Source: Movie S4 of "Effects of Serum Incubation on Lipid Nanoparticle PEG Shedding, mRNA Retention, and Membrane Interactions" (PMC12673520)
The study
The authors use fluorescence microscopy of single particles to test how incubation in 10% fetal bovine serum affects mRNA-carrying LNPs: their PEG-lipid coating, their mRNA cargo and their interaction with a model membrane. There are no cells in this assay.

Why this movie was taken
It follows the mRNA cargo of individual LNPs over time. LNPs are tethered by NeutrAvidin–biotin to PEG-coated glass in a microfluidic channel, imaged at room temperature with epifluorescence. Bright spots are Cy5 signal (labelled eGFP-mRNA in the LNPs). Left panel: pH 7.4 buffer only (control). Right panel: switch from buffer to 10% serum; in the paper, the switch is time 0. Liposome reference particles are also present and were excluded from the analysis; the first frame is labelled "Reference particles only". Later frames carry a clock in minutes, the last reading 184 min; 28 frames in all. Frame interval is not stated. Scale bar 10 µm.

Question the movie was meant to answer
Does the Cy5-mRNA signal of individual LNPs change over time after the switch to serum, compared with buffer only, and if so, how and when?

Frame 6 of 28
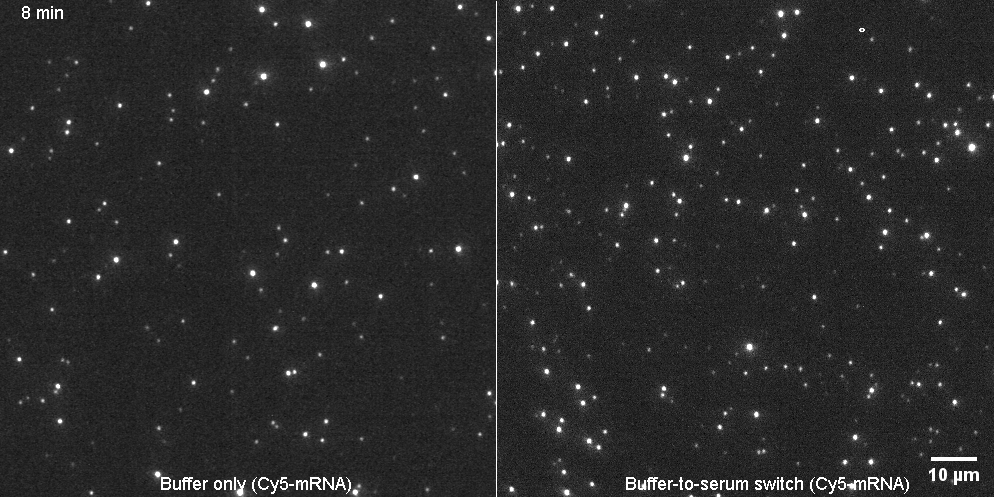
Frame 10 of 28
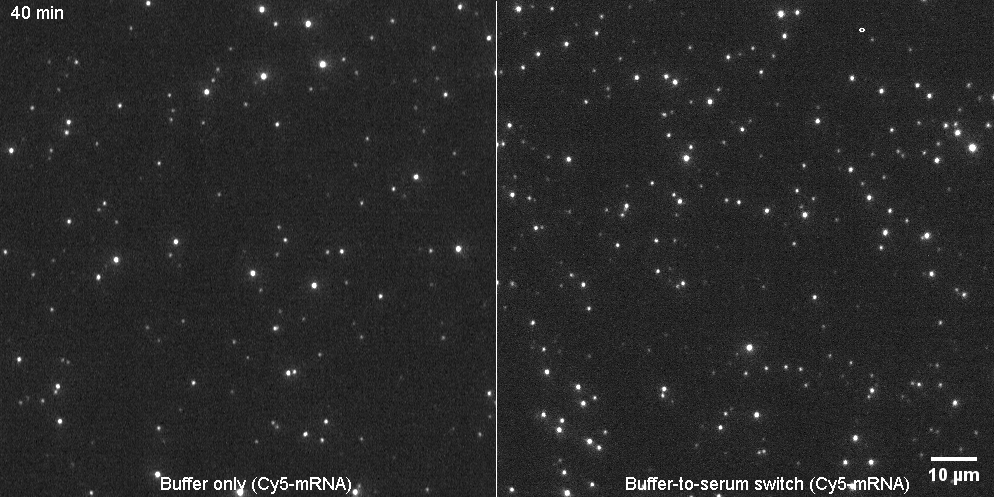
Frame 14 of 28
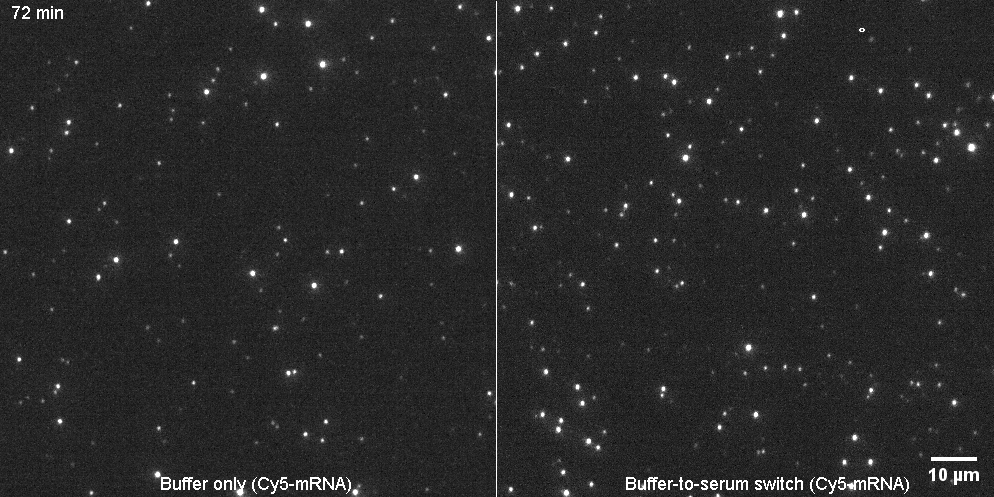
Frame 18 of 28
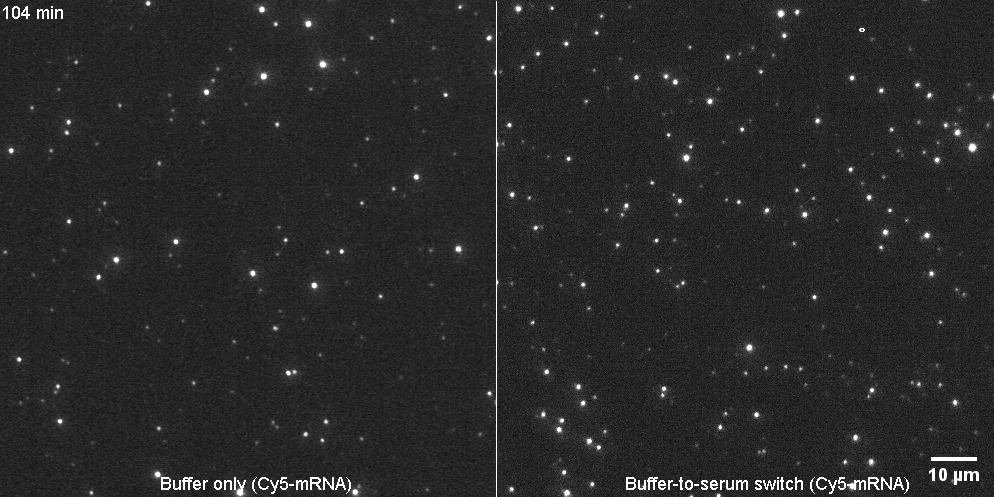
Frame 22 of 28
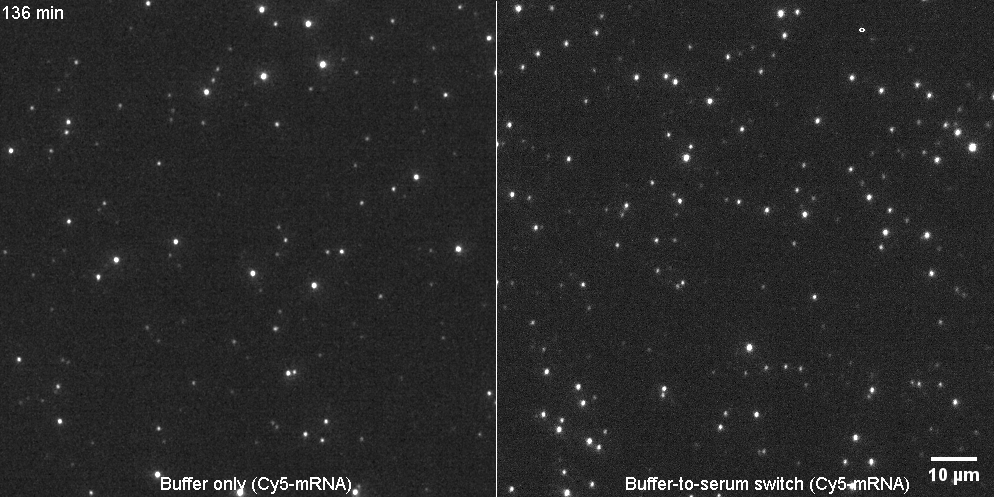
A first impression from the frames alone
PEG-lipid loss and mRNA loss are decoupled in time and in form. The earlier notes give a typical Cy5-mRNA signal of about 80% at 40 min and 69% at the end, with loss mostly early and stepwise, while PEG-lipid label falls gradually to about 58% at 44 min and 29% at 180 min. Late mRNA drops come without a matching PEG drop. So continued shedding of the coat does not by itself empty the particle. Perhaps only an early phase of coat loss, or another serum process such as lipoprotein insertion, destabilises the core; this is inference.

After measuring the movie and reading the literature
Coat label stays when particles drop mRNA late
In the one serum experiment shown, lipid nanoparticles that suddenly lost part of their mRNA after about 48 minutes did not lose coat (PEG-lipid) label with it, and in 13-14 of 15 measurable events the remaining coat dye became slightly brighter.

A lipid nanoparticle in serum loses PEG-lipids from its coat and part of its mRNA. The first reader proposed that the two losses are decoupled in time and form. The two movies can test this, because they show the same field (r about 0.8 between channels, 0.05 for crossed panels), exposed alternately 4 min apart.

The observation holds. PEG label falls smoothly and similarly in nearly all particles; Cy5-mRNA falls very unevenly. A strict detector found 53 mRNA drops in 46 of 61 serum particles and one in 41 buffer particles. PEG fell by more than 20% at 0 of 50 analysable drops, and at 1 of 66 in a wider, more clipped set; an artificial 10% fall would have been visible.

The reading is only partly supported. Most drops (37 of 53) come before 40 min, while PEG is leaving fastest, so the averages overlap in time. In that window PEG spots are clipped by the display; at 0-12 min there is no unclipped event, and the sign points towards PEG loss (2 of 10 positive, not significant). Per-particle losses correlate before size correction (rho 0.27-0.39) and not after it in the two larger sets, but the smallest set keeps 0.41, and step time tracks PEG half-time weakly (rho 0.27, uncorrected). What triggers release, whether early coat loss is a permissive condition, and lipoprotein insertion are all untested. That shedding continues after 60 min depends on dividing by, rather than subtracting, the buffer curve, with 11 usable buffer particles.

The contrast in form, including late steps, is in the paper (Figs 2 and 3). The same-particle comparison is not.

That comparison gave one unexpected result. At mRNA drops after 48 min the remaining PEG dye rises by about 10%, in 13-14 of 15 unclipped events, in the same frame and lastingly, while 45 neighbours change by 1%. At 12-40 min it is about 4% (13 of 16). It is weaker or within sham in other event sets and does not follow drop size. Release from quenching by the departing cargo is my inference; energy-transfer reporters of particle break-up are known (abstracts only). This is one field and one serum run: a lead for an unlabelled-mRNA control, not a mechanism.

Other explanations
1. Detachment or fragmentation: would drop both labels. PEG does not fall at late steps; 3 LNPs whose PEG vanished were excluded. 5% for late steps; not excluded for the first 12 min.
2. Cy5 bleaching, blinking, serum quenching or enzymatic loss instead of escape: buffer has 1 step in 41 and late LNP Cy5 keeps 0.96, against bleaching. Serum-specific dye effects or degradation are not separable from release by Cy5 intensity. 10-15%.
3. Jitter or focus: serum Cy5 panel jitters up to 0.7 px, refitted per frame; 45 neighbours +0.01. 3%.
4. Display clipping: late test uses only unclipped pixels. 5% late, high early.
5. PEG rise by structural opening or dilution of dye rather than energy transfer to Cy5: 25-30%. Against energy transfer: no dependence on relative drop size (rho -0.18 and -0.16) and no rise at 0-12 min, when drops are large.
6. Chance or selection: events were picked on Cy5 only, both permutations p<=0.004, but one field, and the rise was found by looking, not predicted. In other event sets it was weaker: +4.1% inside sham (-4.7 to 5.3) in the 61-LNP set, outside sham only with the stricter threshold; +0.035 inside sham (-0.035 to 0.05) with the loose detector on 70 LNPs; 10 of 14, p=0.017, with a 3-frame window. 20-25%.
7. A shared early permissive coat loss followed by random escape: fully compatible with all data; 40%.

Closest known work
Nearest: PMC12673520 (source, opened): same data; smooth, uniform PEG loss against variable, step-like mRNA loss. Left as new: the paired same-particle test and the late PEG rise.
PMC8155318 (opened at passages): ApoE redistributes lipids in DMPE-PEG mRNA-LNPs and encapsulation drops after 1 day; ensemble scattering, no PEG kinetics; supports a non-PEG route to release.
PMC9798854 (opened at passages): same group, single-LNP stepwise collapse on a membrane at low pH, with intensity increases; different trigger.
PMC9962341 (opened at passages): C14 and C18 PEG LNPs in serum by NTA; no paired cargo signal.
PMC13676829 (opened at passages): review; single-particle methods for shedding are lacking.
PMC13288917 (opened at passages): PEG anchors, corona, function; no paired kinetics.
PMC11783621, PMC11989292, PMC8699184 (not opened, abstracts): energy-transfer loss as a reporter of nanoparticle integrity or load.

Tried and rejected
Fixed-position photometry and a loose reference mask mixed noise into the liposome class and gave frame-wide Cy5 dips; replaced by stricter masks and per-frame refit. A loose step detector gave 15 events in 45 buffer LNPs, so late loose-detector steps are not trusted; the sustained-drop rule gave 1 in 41. Absolute PEG levels from masked fits disagree (0.16 in a check, 0.27 in a check, 0.17) and are not relied on.
Side lead, not pursued: reference liposomes gain green signal in buffer (20 of 20, median 1.62) but not in serum (about 10% of 31 rise), although their Cy5 falls in both (0.41 and 0.26). Simple dequenching by Cy5 bleaching would predict a rise in both, so PEG-lipid exchange from LNPs is possible; if so, part of the buffer PEG 'bleaching' is exchange.

